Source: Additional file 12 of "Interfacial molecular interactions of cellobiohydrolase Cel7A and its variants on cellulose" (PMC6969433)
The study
The authors use single-molecule TIRF microscopy to measure how long the cellulose-degrading enzyme Cel7A of the fungus Trichoderma reesei stays bound to cellulose. They compare wild type, a catalytically deficient mutant, and the isolated catalytic domains of both. There are no living cells: purified enzyme is added to acid-polished cellulose fibrils from the alga Cladophora aegagropila, settled on hydrophobic, BSA-treated glass.

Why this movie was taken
It is a close-up of one fibril end from the binding experiments, treated with WTcore (wild-type catalytic domain without linker and cellulose-binding module) in 50 mM sodium acetate, pH 5. Single greyscale panel; bright signal is Cy5 on the enzyme (labelling from the methods, not the caption), seen only within about 100 nm of the glass. The fibril itself is not stained as far as stated. One frame per second, played at 10 fps; the printed clock runs from 11 to 306 s. Scale bar 1 µm according to the caption. A red arrow is an author annotation.

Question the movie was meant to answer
What happens to the fibril and its associated enzyme signal over time during WTcore treatment?

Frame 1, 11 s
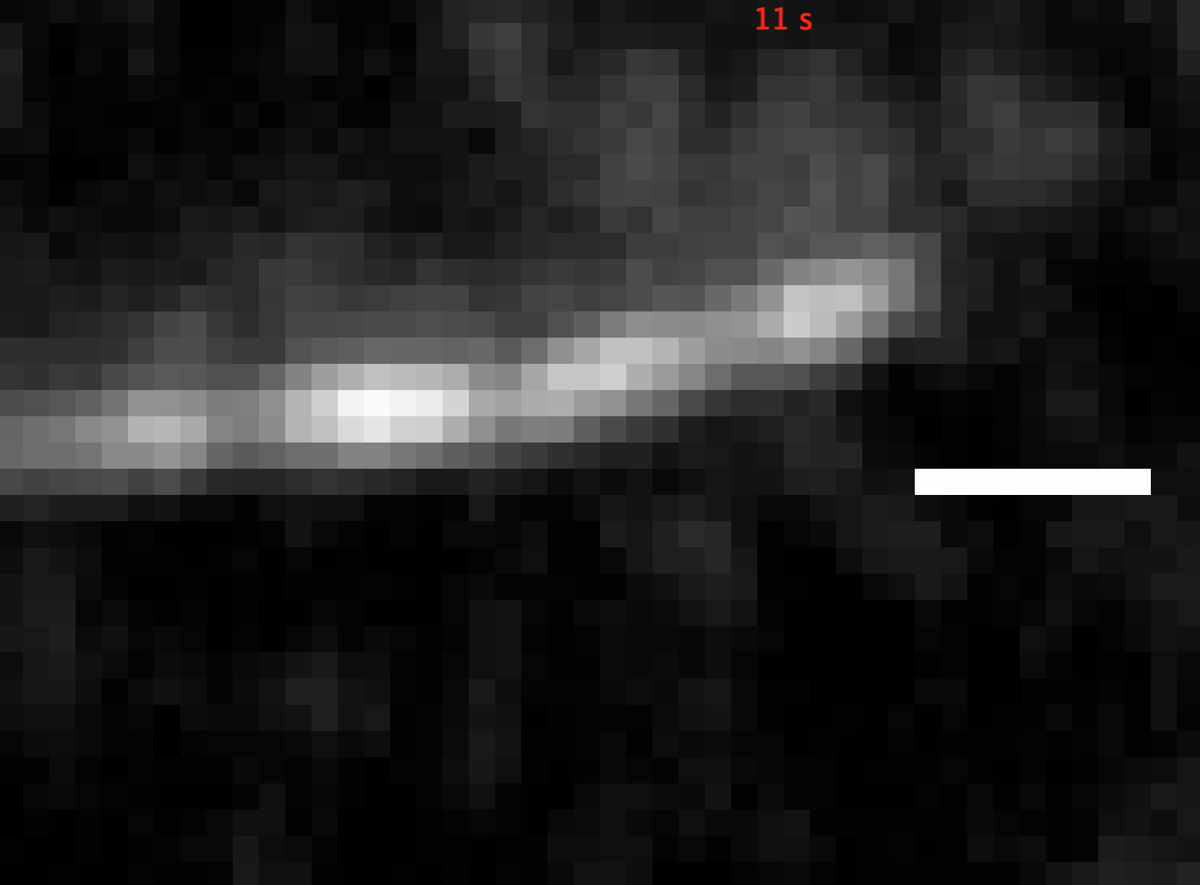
WTcore, the catalytic domain of Cel7A, is already bound along the cellulose fibril, and because the cellulose itself is unstained, its Cy5 signal is what traces the fibril to its end. From other work, Cel7A threads a single cellulose chain, usually from its reducing end, into a tunnel-shaped active site. It then slides along the crystal, cutting off cellobiose at each step, until it stalls, meets an obstacle or lets go. The full enzyme also holds the surface with a cellulose-binding module; WTcore lacks this and its linker, so it must rely on the catalytic domain's own contacts with cellulose. Acid-polished Cladophora fibrils are highly crystalline bundles of many chains, so one run removes only a thin strand and visible erosion would need many.

Here enzyme occupies roughly 4 µm of fibril up to the tip, unevenly: about four brighter patches sit on a continuous weaker signal. Each patch is near the optical limit and probably holds several molecules, perhaps where chain ends or surface defects are accessible, or where the fibril lies closer to the glass. The faint haze along one side could be enzyme on the glass or on loose cellulose. One frame cannot show whether these enzymes are moving or cutting, so this is the baseline for the fibril's shape and enzyme load.

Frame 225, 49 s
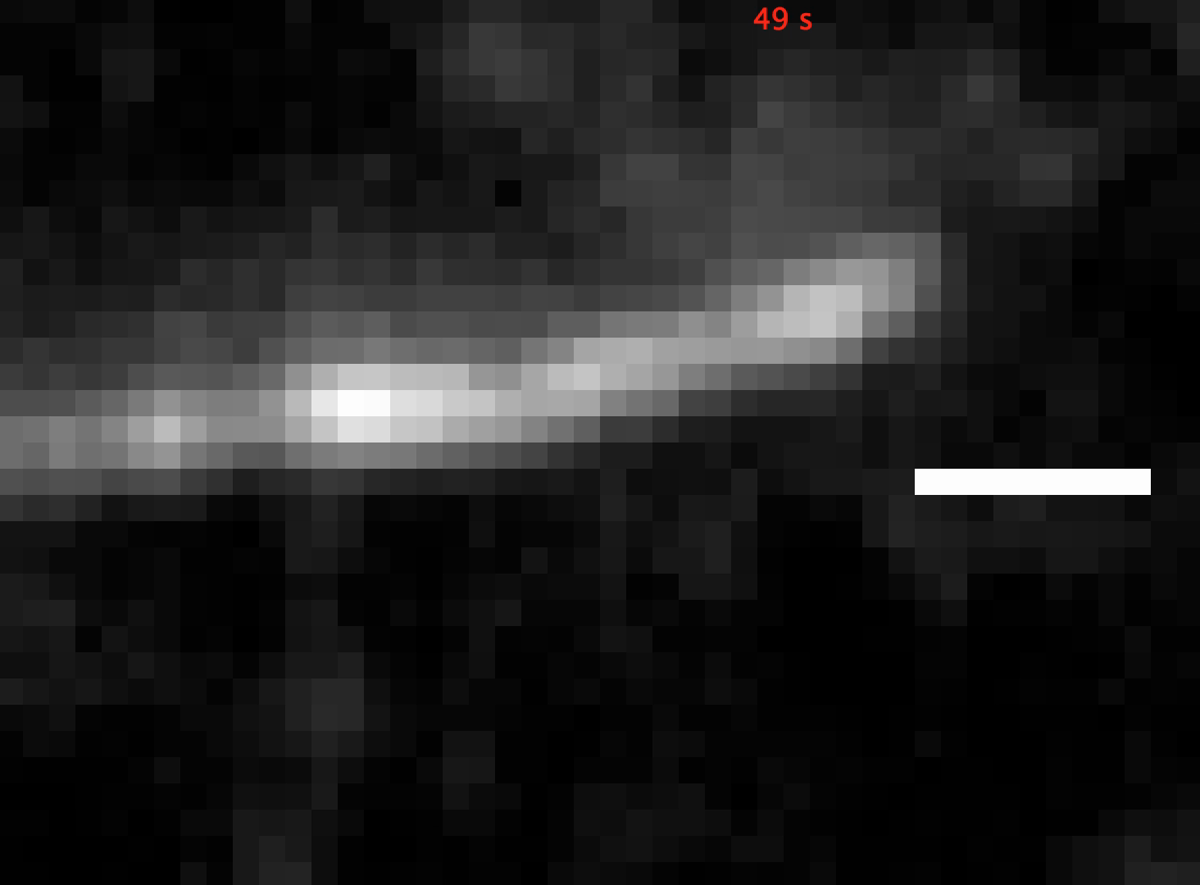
Over these 38 s WTcore stays bound along the same stretch of cellulose, and the fibril end neither retreats nor bends. Total load is almost constant, but the innermost (fourth) patch loses about a tenth of its signal between roughly 25 and 35 s and does not regain it by 49 s, probably because a few molecules left or bleached. The other patches only flicker. Their population may be steady because arrivals balance departures, because many molecules stay bound, or both; overlapping molecules hide individual events.

This stillness does not mean the enzyme is inactive. In single-molecule work on bacterial cellulose, most Cel7A molecules sat still, and the moving minority averaged 3.2 nm/s over runs of about 39 nm [PMC8390518]; the enzyme without its binding module ran at similar speed and length [PMC13315674]. Such runs are too short to resolve here, and each removes just part of one chain.

The haze beside the tip also persists, which favours enzyme held on the glass or on fine cellulose over enzyme drifting past in solution. Within it, a faint spot about 0.7 µm from the fibril is clear from about 20 to 38 s and gone by 49 s, as expected if a few molecules bound there and left, or went dark.

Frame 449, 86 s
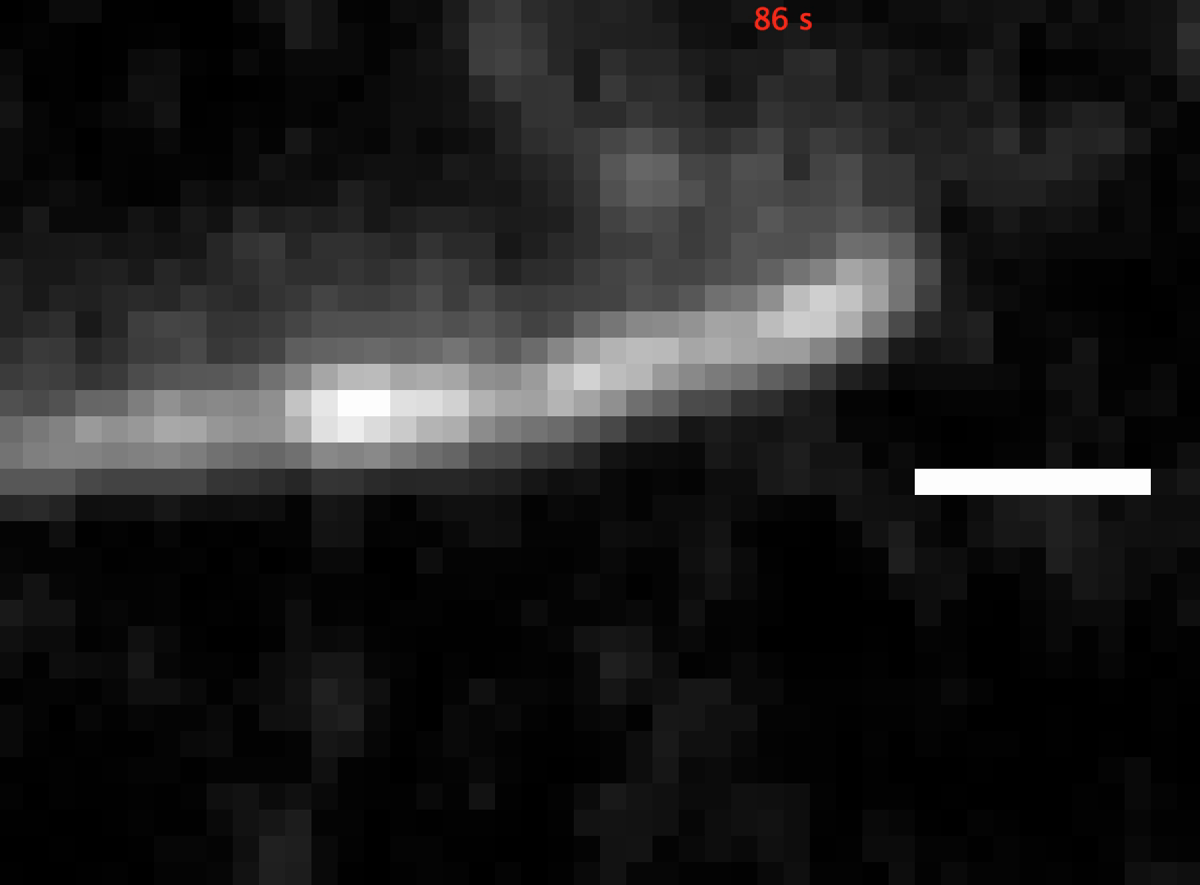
WTcore still occupies the same length of fibril, and the cellulose end keeps its shape and position through 86 s. The brighter patches keep their places and only flicker. The outermost signal at the tip is the exception: it drops by roughly a tenth at about 66–70 s and recovers only partly. The end does not move sideways with it, so this looks like a few molecules lost or gone dark rather than bending, and the loss of signal alone does not show that cellulose was removed.

The catalytic domain alone has therefore kept the fibril loaded for 75 s. Light gradually destroys Cy5, so a fixed set of molecules might be expected to dim; the nearly steady signal could mean that fresh enzyme keeps replacing lost or bleached molecules, or simply that bleaching is slow. Patches that stay put fit favoured binding sites or stalled enzymes better than a group moving together.

Within the haze, the faint spot about 0.7 µm from the fibril returns from about 62 s and is bright again at 75–78 and 86 s, at the place where it had shone before 40 s. Reuse of one site suggests enzyme returning to, or dyes blinking at, a fixed spot on the glass or a cellulose fragment.

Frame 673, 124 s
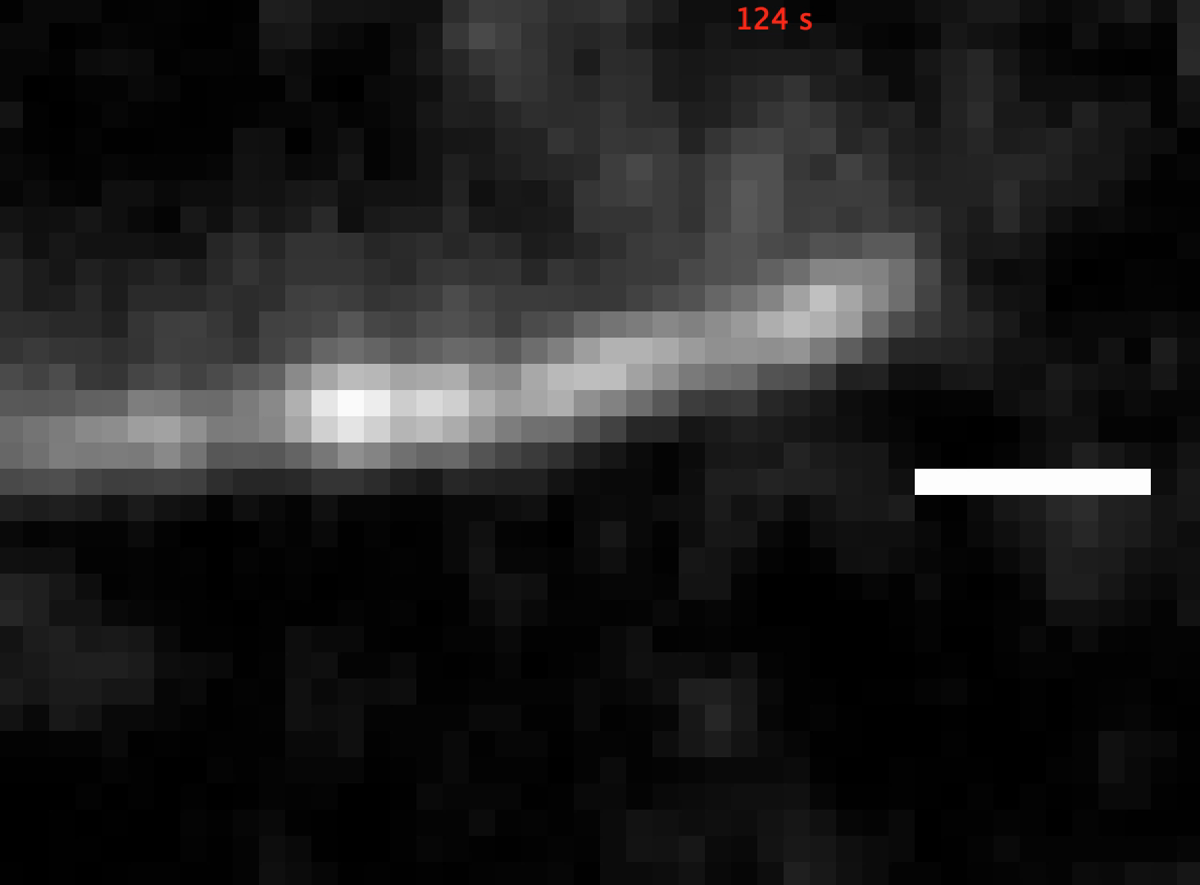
WTcore keeps the fibril loaded through 124 s, and the cellulose end has neither retreated nor bent. The second patch from the tip fades by nearly a tenth to a low around 95–105 s and then partly recovers, while the patch nearest the tip ends a little dimmer. Partial recovery points to enzyme exchange or dye blinking rather than steady bleaching. The haze running along the inner fibril also brightens by about a sixth near 105–113 s and falls back while the fibril beside it barely changes, so part of that haze is probably enzyme on something separate, perhaps a neighbouring strand.

The more informative signal is farther out beside the fibril. The faint spot weakens, returns and weakens again at the same place, as expected if a few molecules bind and leave, or their dyes blink, at a fixed site. Around it, the haze repeatedly resolves into a faint band slanting toward the fibril near its tip. That shape tips the balance toward enzyme on fine cellulose strands, perhaps splayed from the fibril or lying across the glass, though the unstained cellulose cannot confirm it.

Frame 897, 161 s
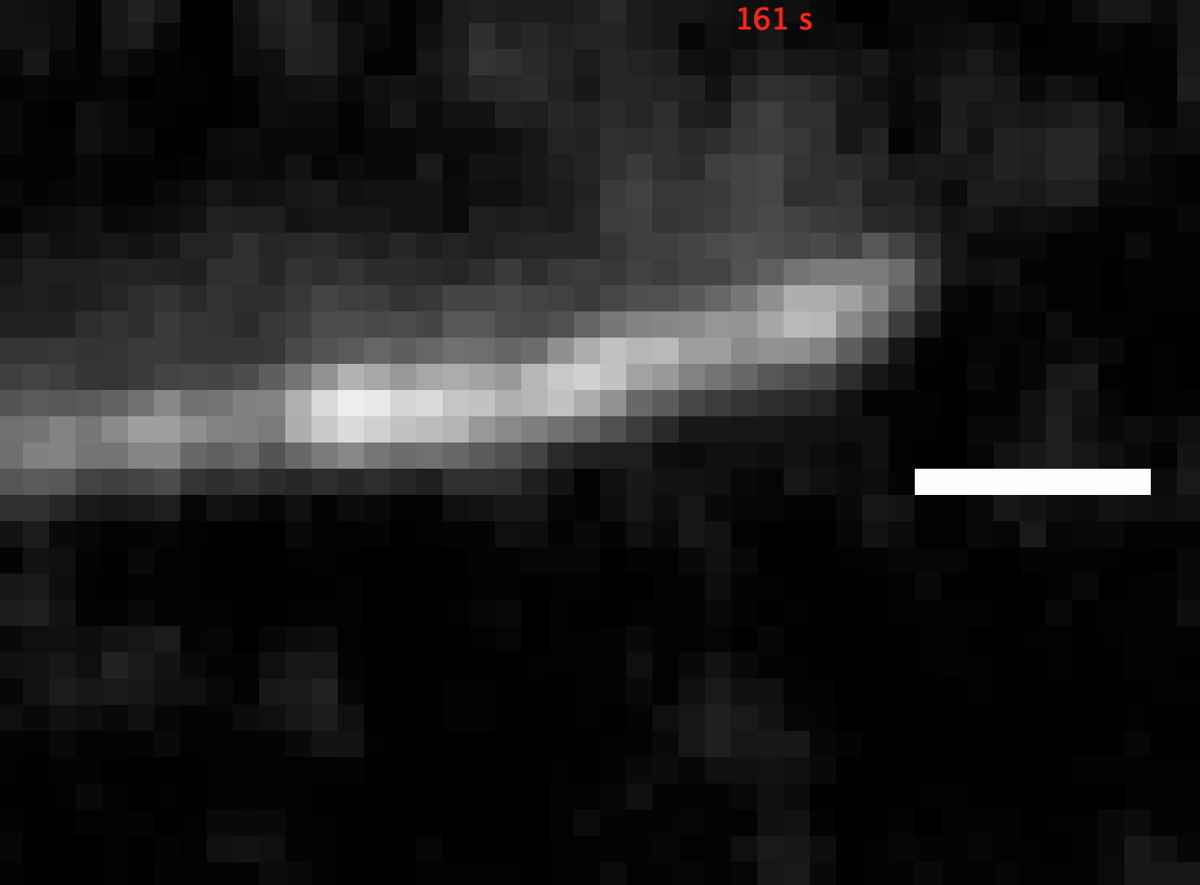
WTcore still loads the whole fibril at 161 s, and the cellulose end has not bent. The two patches nearest the tip now change in opposite directions. The inner one brightens quite abruptly at about 135 s and stays about 6% brighter through 161 s, probably because new molecules bound. The outer one slowly dims by several percent, and the outermost signal beyond it drops further at about 150 s and stays low. Opposite changes in neighbours argue against uniform bleaching or a change in illumination; they fit local gain and loss of enzyme, although bleaching could contribute at the tip. The lit end draws back by only a few hundredths of a micrometre, as fading alone would produce, so it does not show shortening of the cellulose.

Beside the fibril, WTcore signal resolves at times into two faint bands converging near the tip. The spot on the slanting band flares at about 152–157 s and fades by 161 s, while the steeper band weakens over the same seconds without vanishing. Such independent flicker along repeatable paths fits enzyme exchanging, or dyes blinking, on separate fine strands, though whether these join the fibril remains a guess.

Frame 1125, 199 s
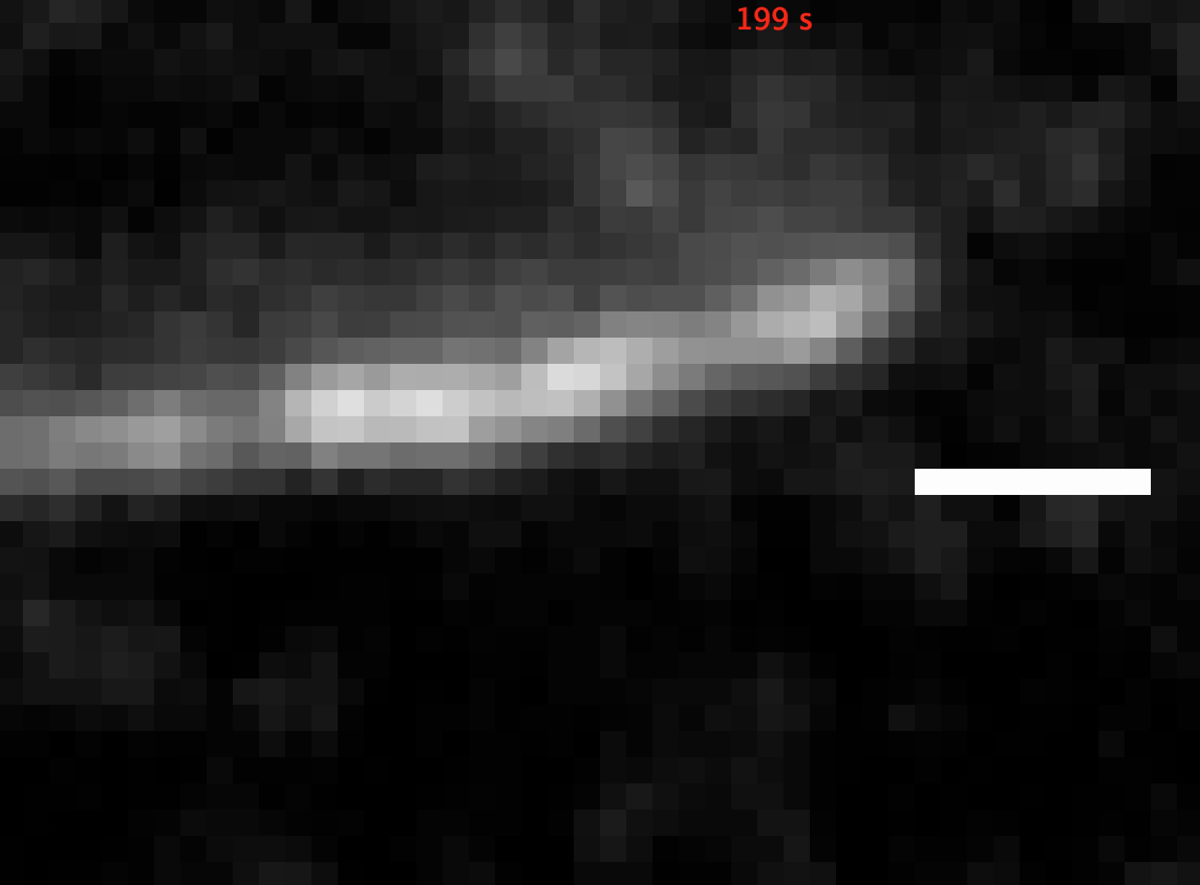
WTcore still loads the fibril up to an unmoved tip at 199 s, so the cellulose shows no visible erosion after more than three minutes of treatment. The brightest patch, the third from the tip, loses about a tenth at its centre between roughly 160 and 199 s and flattens into two weak maxima about 0.3 µm apart. Probably a few molecules left or bleached, exposing neighbours that had been blurred together. Sliding could contribute, but the patch does not shift as a unit and its total signal hardly changes. The weaker signal joining the first and second patches also dims by about 5% from about 188 s, again with no movement of the fibril there.

Beside the fibril, the spot on the slanting band that had faded by 161 s is back by 167 s and recurs through 199 s. A second spot, about 0.8 µm farther out on the same line, strengthens from about 182–186 s, while the steeper band comes and goes. Two sites on one straight path strengthen the case for WTcore on a fine cellulose strand. The return could be rebinding or dye blinking, and nothing yet shows that the enzyme peeled this strand away.

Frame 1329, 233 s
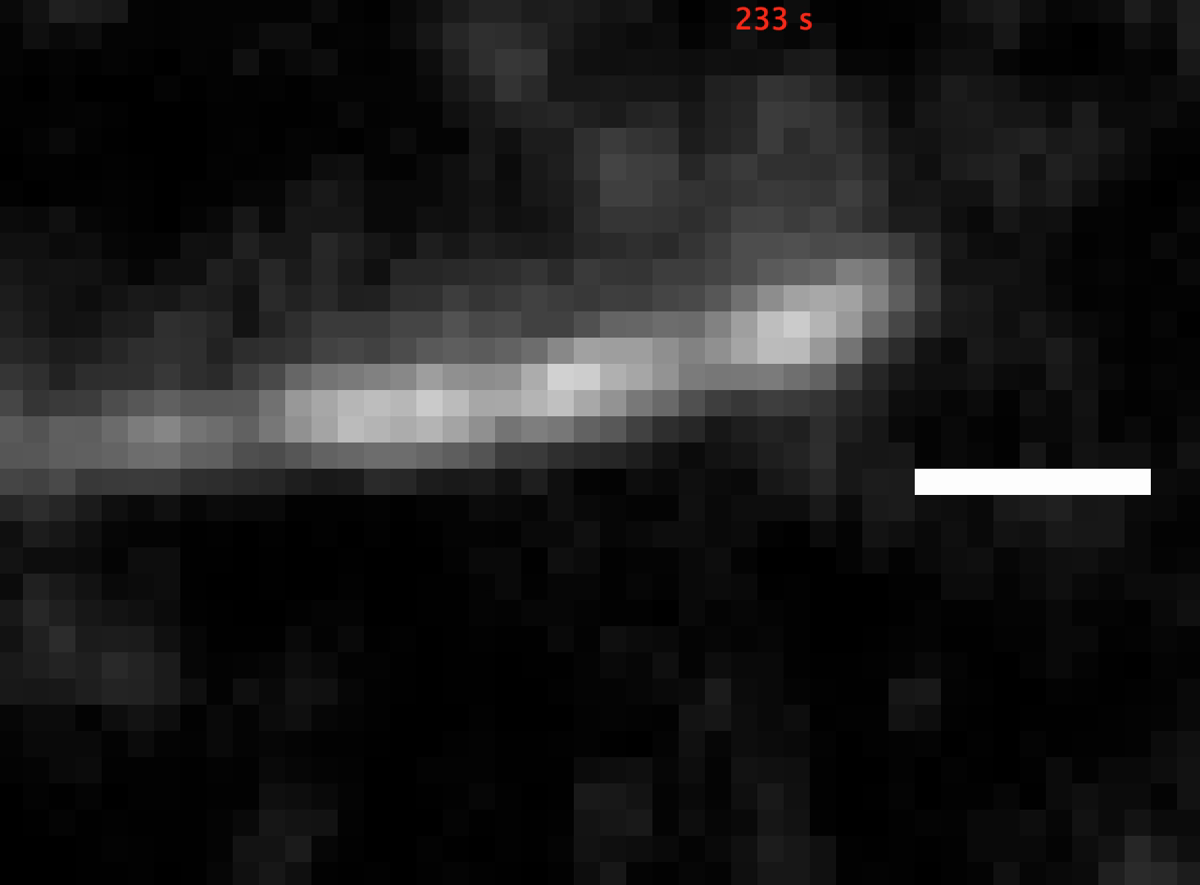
Between 231 and 232 s the inner fibril abruptly loses about a quarter of its WTcore signal, and it is still low at 233 s. The drop runs along about 2 µm, from the edge of the view through the fourth patch and most of the third, and the haze lying along that side of the fibril falls by about a third in the same second. The two patches nearest the tip lose almost nothing and the rest of the background does not change, so this is neither a lamp flicker nor a focus change. Many separate enzymes would not be expected to let go or bleach together in one second. More probably this stretch rose slightly out of the thin lit layer, or a neighbouring strand carrying enzyme lifted or left; the loss of haze suits either. A fall this size would need a rise of only tens of nanometres.

Before that, WTcore changed only locally. The third patch, flattened at 199 s, brightened on its tipward side to a peak near 217 s and then dimmed there, while the patch nearest the tip gained several percent between about 205 and 230 s; enzyme rebinding or dyes recovering from a dark state would explain both. The tip itself has not clearly moved by 233 s.

Beside the fibril, the inner spot on the slanting band weakens, returns by 222–227 s and fades again at the same site, which favours repeated binding or blinking over travel.

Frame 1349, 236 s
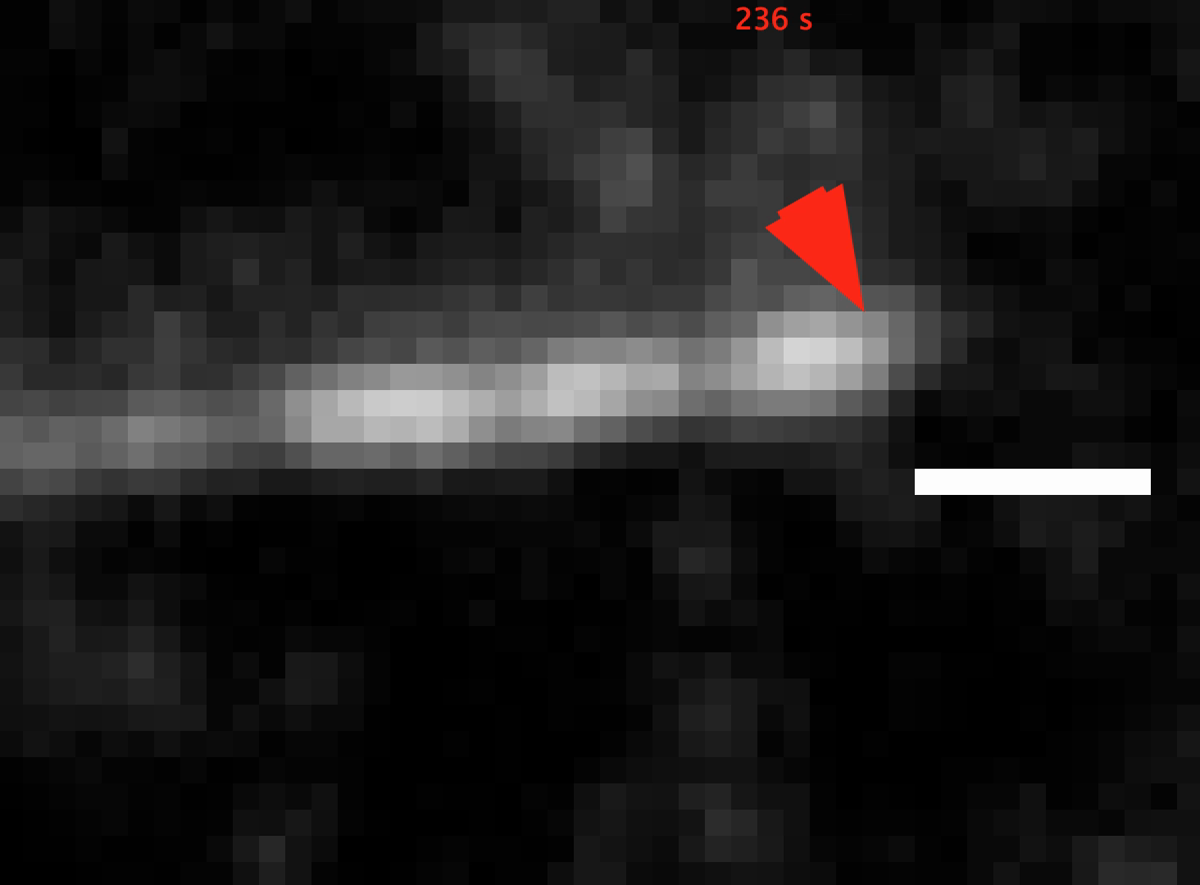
The cellulose end, held still for almost four minutes, swings sideways and straightens in two quick steps, 234–235 and 235–236 s. The WTcore-loaded tip loses its upturn: the outermost signal moves about 0.2 µm across the fibril axis, the patch nearest the tip about 0.13 µm and the second patch only about 0.03 µm, so the fibril bends about a point near the second patch. The inner fibril and the fine-strand spot stay in place, which rules out stage drift. The authors' arrow follows the same end.

This is bending of the fibril rather than enzyme travel, because the shift is sideways and far faster than Cel7A's few nanometres per second. The tip also keeps its enzyme signal and does not shorten.

The inner fibril and the haze beside it, which dimmed together at 232 s, are still dim, and the tip swings away from that haze side only about 3 s later. The two changes are probably one mechanical release: a contact with the glass or with a neighbouring strand gave way along the inner fibril, and stored bend in the end then relaxed. Enzyme cutting could have freed it, but passive detachment or flow would look the same, and nothing here reports a cut.

